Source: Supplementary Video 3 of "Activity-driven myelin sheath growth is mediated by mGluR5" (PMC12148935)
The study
The authors use drugs, mutants and light stimulation of neurons in living zebrafish larvae to test what mGluR5 does in myelin sheaths, the wraps that oligodendrocytes form around axons.

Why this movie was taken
It is the raw recording from a wild-type larva treated with CHPG, an mGluR5 agonist. Companion videos show vehicle (DMSO) treatment and mutants lacking both mGluR5 genes (grm5a, grm5b). In the CHPG tests, larvae also received tricaine, a sodium channel blocker, to lower neuronal activity. Membrane-tethered GCaMP7s, driven by the mbp promoter in myelinating cells, is brighter when calcium rises. The single panel is false-coloured, apparently from dark blue/purple (low) to red (higher); no colour key is given. Images were taken in dorsal spinal cord as ten-plane confocal stacks at about 1 Hz. The clip has 101 frames; whether it plays every time-point, the exact larval age and the scale are not stated. Structures are unlabelled.

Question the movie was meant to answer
Does the myelin calcium signal change over time in a CHPG-treated wild-type larva, and if so where, how strongly and for how long?

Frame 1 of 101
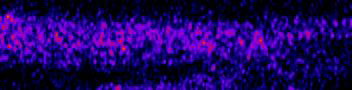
Oligodendrocytes in the dorsal spinal cord wrap axons in myelin sheaths, and membrane-tethered GCaMP7s reports calcium close to the membrane of these myelinating cells. Axons normally influence sheaths through activity: firing can release glutamate, and mGluR5, known from other cells as a Gq-coupled receptor, can trigger phospholipase C, IP3 and calcium release from internal stores. Calcium transients in young sheaths have been linked in earlier zebrafish work to sheath growth or shrinkage, depending on their size and duration. Here CHPG stimulates mGluR5 directly while tricaine, used in these tests, suppresses sodium-channel-dependent firing, so any rise should depend less on axonal activity.

At the start the myelin is probably near a low resting calcium level. GCaMP7s signal runs along an elongated band, likely one or more sheaths along the cord, with a fainter parallel strip beside it that may be another sheath or process. The reporter is dimmer toward one end, which could mean lower calcium, less membrane or a sheath leaving the imaged depth. Scattered brighter points lie along the band, but at this low signal they may be photon noise rather than calcium microdomains. One frame cannot separate baseline from a response; later frames must show whether brightness rises together over a continuous stretch of sheath.

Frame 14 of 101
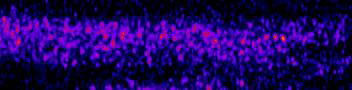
The myelin stays near its starting calcium level over this interval, with no sustained rise along the main sheath band or the fainter parallel strip. The bright GCaMP7s points seen at the start do not persist: they appear at new positions along the band, and even a small mid-band cluster around frame 7 is gone by frame 10. In earlier zebrafish work, myelin calcium transients typically lasted seconds or longer and spread along part of a sheath, so these specks are more likely photon noise than microdomains, though very brief local events cannot be excluded.

The dimmer end remains dim throughout, which fits less reporter membrane in the imaged depth better than a passing calcium difference. The quiet period does not show that CHPG is ineffective. mGluR5 may not yet have driven enough store release to register, or the release may come in intermittent bursts; the time of drug addition relative to this clip is unknown.

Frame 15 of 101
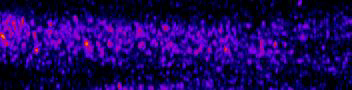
The myelin remains close to its resting calcium level, with no rise along the sheath band that exceeds the flicker between frames. A short row of bright GCaMP7s points near the dimmer end has mostly faded one frame later. Calcium release through IP3 receptors usually takes longer than this to clear, and GCaMP7s itself dims over a good fraction of a second or more, so photon noise remains the simpler reading, although a very brief local release is possible if frames are about 1 s apart.

At the opposite, brighter end, the signal looks somewhat denser over a short continuous stretch of the band. That is the pattern a local rise in sheath calcium would begin with, but bright points were already there and a slight shift of the tissue in depth could also do this. It counts as a response to CHPG only if the stretch stays bright or spreads in later frames.

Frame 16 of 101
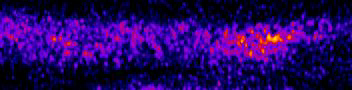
Calcium has probably begun to rise locally in the myelin near the dimmer end of the band. Within one frame, GCaMP7s brightens across a continuous stretch covering roughly a fifth of the visible band, and tapers into a thinner extension toward the dim end. Many neighbouring points brighten together, unlike the scattered flicker before, while the rest of the band stays near baseline. That suggests a regional event in one sheath or part of one, not a rise throughout the myelin.

Such a fast onset would fit cooperative release from internal stores, with IP3 receptors recruiting their neighbours. mGluR5 driven by CHPG could supply the IP3, but a spontaneous transient or calcium entry would look the same here. A tissue tilt in depth also remains possible, so persistence matters.

The denser stretch I flagged at the opposite end has faded and was probably fluctuation. The dim end also holds more reporter membrane than I suggested.

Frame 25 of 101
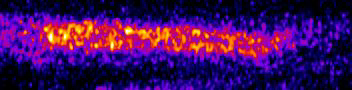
A calcium rise spreads along the myelin from the dimmer end, where it began, and then holds. GCaMP7s brightening extends a little toward the other end in frame 17, fills most of the band by frame 19, and is strongest at the far end by frame 21. It is still high at frame 25, when the starting end perhaps begins to dim. This ordered spread and persistence make tissue tilt an unlikely cause.

The rise stops sharply near the far end, and the membrane beyond it, like the parallel strip, stays near baseline. The active stretch is therefore probably one sheath, or most of one, bounded at its end, although no node is labelled.

Spread over a few frames fits regenerative store release, with calcium sensitising neighbouring IP3 receptors. The plateau suggests that release or calcium entry continues to match clearance. CHPG acting through mGluR5 could drive this, but this movie alone cannot exclude a spontaneous event.

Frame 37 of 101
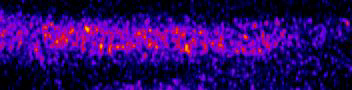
Calcium in the active sheath now falls, so clearance has overtaken release or entry, but the sheath is not yet back at rest. GCaMP7s stays high through frame 27, drops clearly by frame 29, falls to half of its rise by about frame 32 or 33, and is still about a third of the way up at frames 35–37. If every time-point is shown at about 1 Hz, calcium has stayed above half of its rise for roughly 15 s. The starting end did begin to dim early: it was brightest around frames 18–19 and then held a slightly lower level until the general fall. That fall is proportionally similar along the whole sheath, with no clear retreating wave.

A near-uniform decline fits pumps along the whole sheath, probably SERCA and plasma-membrane calcium ATPase, restoring calcium as IP3 receptors close or stores deplete. Receptor desensitisation could contribute, assuming CHPG is still present. Bleaching is unlikely, because the neighbouring membrane does not fade comparably. Contrast at the sheath's far boundary is now weak partly because the membrane beyond it rests brighter than this sheath. Whether the sheath fires again remains open.

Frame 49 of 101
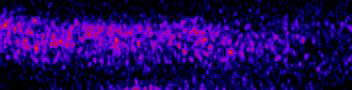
The active sheath keeps clearing calcium through this interval and has nearly, but not quite, reached rest, with no second transient. Its GCaMP7s signal still carries about a fifth of the rise at frame 41, about a tenth at frame 45 and slightly less at frame 49. From about frame 41 the far boundary can no longer be made out, but that does not mark the return to rest: the membrane beyond it was brighter than this sheath before the transient, so the two look alike while calcium is still raised. This supports the earlier suspicion of residual calcium.

The decline since about frame 28 follows roughly one exponential, losing two thirds of the remaining excess every 10 frames or so. That is what pumps would produce if they cleared calcium in proportion to the excess, with no separate late release needed, though weak residual entry could hide in the tail. If CHPG is still present, the decline suggests that agonist does not hold calcium high continuously: mGluR5 desensitisation, IP3 receptor inactivation or store depletion could each end the release. The scattered bright points and small changes in the parallel strip stay within the flicker, so they do not show new release.

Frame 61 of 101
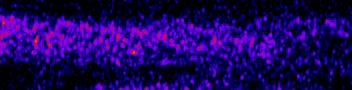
The active sheath finishes clearing its calcium and reaches rest, with no second transient. GCaMP7s was still slightly raised along the sheath at frame 49 and settles to about its starting level by roughly frames 57–61, so the slight dimming over this interval is mostly the end of the clearance and not bleaching or noise. If every time-point is shown, the whole transient, tail included, took about 40 s. No continuous stretch brightens and holds or spreads as it did from frame 16, and the dimmer end, where the rise began, shows only bright points that change position.

The membrane beyond the sheath's far boundary looks slightly brighter than usual around frames 50–56, by about 15%, and is back by frame 61. A weak calcium rise in a neighbouring sheath is possible, but it has no front and this membrane drifts in brightness anyway, so a small change in depth explains it as well.

The sheath has only just come to rest, so its silence says little yet about whether mGluR5 stimulation will retrigger it. Receptor desensitisation or slow store refilling could hold it back, but infrequent, chance-triggered release would look the same.

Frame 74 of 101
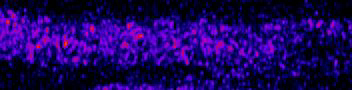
The active sheath remains at its resting calcium level, and no second transient begins. GCaMP7s still flickers along the band, but no continuous stretch brightens and holds or spreads. Near the end where the first rise began, a bright point at frame 72 is gone by frame 74, so it does not look like renewed regional release. The parallel strip also shows only flicker.

The membrane beyond the sheath's far boundary often remains slightly brighter than the sheath without building or travelling, as it was before the transient, which supports more reporter membrane there over a slow calcium event. The sheath itself now sits a few per cent below its starting level; slight bleaching or a small change in depth could account for that, since calcium has already cleared.

The sheath has been at rest for only about 15 frames, far less than its transient lasted. If CHPG is still present, it has not retriggered release in that time. Lasting receptor desensitisation, stores still refilling and a low chance of triggering all remain possible, and one event cannot separate them or show that CHPG caused it.

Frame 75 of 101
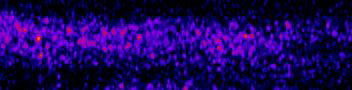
The active sheath is still near its resting calcium level, with no clear second transient. Toward the dimmer end, where the first rise began, two adjacent GCaMP7s points brighten and the membrane around them looks slightly denser. The membrane between and beyond them stays dim, however, and equally bright points appear elsewhere along the band, including past the sheath's far boundary. At frame 16, by contrast, a continuous stretch brightened together.

A small cluster could be a few IP3 receptors opening without recruiting enough neighbours to start a wave, or the first trace of a new one. Photon noise explains it as well, since similar points have repeatedly vanished within a frame or two. Its location makes it worth following: a second rise from this end would suggest a preferred initiation site and show that the sheath had recovered from any refractory state. The parallel strip looks patchier and weaker, within its earlier flicker, so it gives no sign of calcium release.

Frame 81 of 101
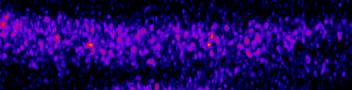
The active sheath stays near its resting calcium level, and the paired bright points at frame 75 do not start a second rise. They are gone from that spot by frame 76, and no wave follows, so photon noise is the likeliest explanation. An isolated, brief opening of a few IP3 receptors remains possible, but it evidently recruited no neighbours.

Toward the dimmer end, GCaMP7s looks a little denser in small patches at frames 79 and 81. The patches differ in position and shape, and frame 80 shows no steady build-up between them, unlike the continuous stretch that brightened at frame 16 and then spread. Slight movement of the membrane in depth could also add signal there. The membrane past the sheath's far boundary and the parallel strip only flicker.

The sheath therefore still gives no evidence of a repeat-firing site or of recovery from a refractory state. If CHPG is still present, continued agonist exposure is not enough to retrigger regional release over this interval.

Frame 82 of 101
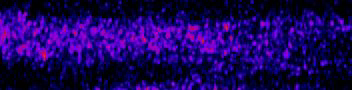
The sheath's calcium shows no second rise. The patches near the dimmer end at frame 81 have broken up into weaker, scattered GCaMP7s points, and that stretch is now slightly dimmer than its usual resting level, which supports reading them as flicker or brief movement rather than building release. Over the same step, the middle of the band, up to where the dim end begins, looks more evenly filled, with fewer dark gaps, but its overall brightness does not leave the resting range.

The start of regional store release should raise the whole stretch together, as at frame 16, where the signal roughly doubled in one frame. Here the points are only spread more evenly, with no net gain and no front, so there is no sign that IP3 receptors are recruiting one another. A small shift of the sheath in depth could add to the loss at the dim end, as could noise. The parallel strip shows no change beyond flicker.

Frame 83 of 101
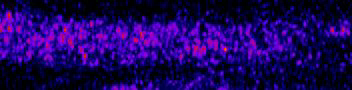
The active sheath remains at resting calcium, and the more even filling of the mid-band at frame 82 does not develop. GCaMP7s there has broken up again into bright points separated by dark gaps, with no net change in level, so it was flicker. One frame after its first regional rise, by contrast, the sheath was still bright and the signal was extending.

Toward the dimmer end, GCaMP7s signal is redistributed: a few patches nearest the middle look denser while the membrane along one edge looks sparser. Regional store release should raise calcium across neighbouring membrane together, so this mixed gain and loss fits noise or a small movement of the sheath better. Two bright points at the extreme dim end lie where a weaker streak was already present, and the membrane between them and the rest of the band stays dim. A very local IP3 receptor opening is possible there, but one frame cannot show it. The parallel strip only flickers.

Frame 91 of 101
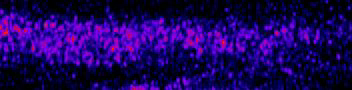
The active sheath stays at resting calcium, and no second transient starts. The two GCaMP7s points at the extreme dim end in frame 83 are gone by frame 84, so they were most likely noise and not local release. Where the dim end begins, small groups of points look denser at frames 88, 90 and 91, but they change position and shape each time and do not fill in or advance along the sheath. The first rise crossed most of the band within about three frames, so a similar wave would have shown itself by now.

The sheath has been at rest for a little over 30 frames, still somewhat less than its transient took from onset to full recovery. If CHPG is still present, mGluR5 stimulation either triggers release rarely, has desensitised, or is waiting on refilled stores; one event cannot tell these apart.

A faint oblique line leaving the parallel strip, visible at frame 83, shows again at frame 91. It is probably a thin process or neighbouring sheath that stays in place near the detection limit, not a calcium rise.

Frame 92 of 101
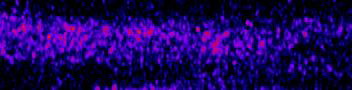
The active sheath stays at resting calcium, with no second transient under way. At the dim end, some GCaMP7s points seen at frame 91 fade while others appear nearby, and a dark gap opens along one edge. Signal is lost as well as gained, so this is flicker or slight movement in depth, not a regional rise.

Where the dim end begins, several points now form a tighter bright group, close to where small clusters showed at frames 88–91. A few IP3 receptors opening together could do this, but the membrane around the group does not fill in as the continuous stretch did at frame 16. Only persistence or spread would make it release.

The membrane past the sheath's far boundary loses its brightest points, and the oblique line off the parallel strip is no longer distinct, consistent with a structure near the detection limit. Neither change indicates a calcium event.

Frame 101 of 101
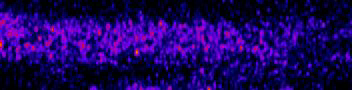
The active sheath ends the movie at resting calcium, without a second transient. The tight GCaMP7s group I flagged at frame 92 has dispersed by frame 93, so it was most likely noise. A denser mid-band patch at frame 98 breaks up by frame 99, and single bright points toward the dim end at frames 97 and 98 differ in position and are gone by frame 99. None recruits the membrane around it, and the parallel strip only flickers.

Over the whole clip, then, calcium clearly rose once, along one probable sheath, and took about 40 frames from onset to full recovery, followed by about 45 quiet ones. That fits regenerative store release that is rarely triggered, or mGluR5 that desensitises under continued CHPG; so short a silence cannot separate these. Nor can one event show that CHPG caused it. That needs transient frequency, size and duration compared across many sheaths with DMSO-treated larvae and with mutants lacking both mGluR5 genes, where a CHPG effect acting through mGluR5 should be lost.

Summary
Oligodendrocytes wrap spinal axons in myelin sheaths, and membrane-tethered GCaMP7s reports calcium in those sheaths. In other cells, mGluR5 acts through Gq and IP3 to release stored calcium. CHPG stimulates it directly, though in rat neurons it activates mGluR1 equally well (PMC3416681), while tricaine, used in these tests, lowers axonal firing.

The myelin stayed near rest through frame 15. At frame 16, calcium rose over a continuous stretch near one end of a probable sheath. The rise crossed most of it by frame 19, was strongest at the far end by frame 21, and held until about frame 27. It dropped clearly by frame 29, was half gone by frames 32–33, still carried about a fifth of its size at frame 41, and reached rest near frames 57–61. The sheath then stayed quiet for the last 45 or so frames. If every time-point is shown at about 1 Hz, calcium stood above half of its rise for about 15 s and took about 40 s from onset to full recovery.

Regenerative store release opposed by pumps probably explains this, but neither stores nor IP3 was measured. Calcium entry remains possible: in cultured rat oligodendrocytes, local transients arise without neurons and need both store-operated entry and store release (PMC7438061).

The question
Yes, calcium changes over time: this larva shows one clear transient, along one probable sheath, from frame 16 to about frame 57. At its height the displayed signal is roughly 2.6 times rest, while the parallel strip stays at baseline and the membrane beyond the far boundary changes little. The high level lasts about 10 frames.

The movie answers the question only partly. Location and time course are clear, but strength is approximate without a colour key, and seconds depend on whether frames were skipped. One event cannot show that CHPG or mGluR5 caused it. In the companion clips, the DMSO wild type shows a much weaker, partial rise, but myelin in mutants lacking both mGluR5 genes also brightens, slowly with DMSO and, with CHPG, slowly and then abruptly in one patch. Sheath transients can therefore occur without mGluR5, and only counts across many sheaths can reveal a CHPG effect.

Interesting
First, calcium rose from near one end, spread within a few frames, and stopped sharply at the other. The sheath may have a preferred initiation site and act as one calcium compartment. I am confident of the direction, but not of the site or that the boundary is a sheath end. Repeated events, imaged faster with a node marker, would test this.

Second, onset travelled, whereas decline ran at nearly the same pace everywhere, roughly a single exponential with a time constant near 10 frames. Release may be relayed while clearance acts everywhere. I am fairly sure of the pattern, less of the mechanism. Blocking SERCA or IP3 receptors, or removing external calcium, could separate release, entry and clearance.

Third, neighbouring membrane stayed largely quiet, and at frame 25 the active core looks narrower than the resting band, perhaps because another, silent sheath overlaps it. Membrane past the far boundary was only faintly brighter around frames 50–56, within what movement in depth could give. Sheaths may differ in mGluR5 or excitability, or the event may be chance. I am unsure; sparse labelling, receptor tagging and longer recordings would help.

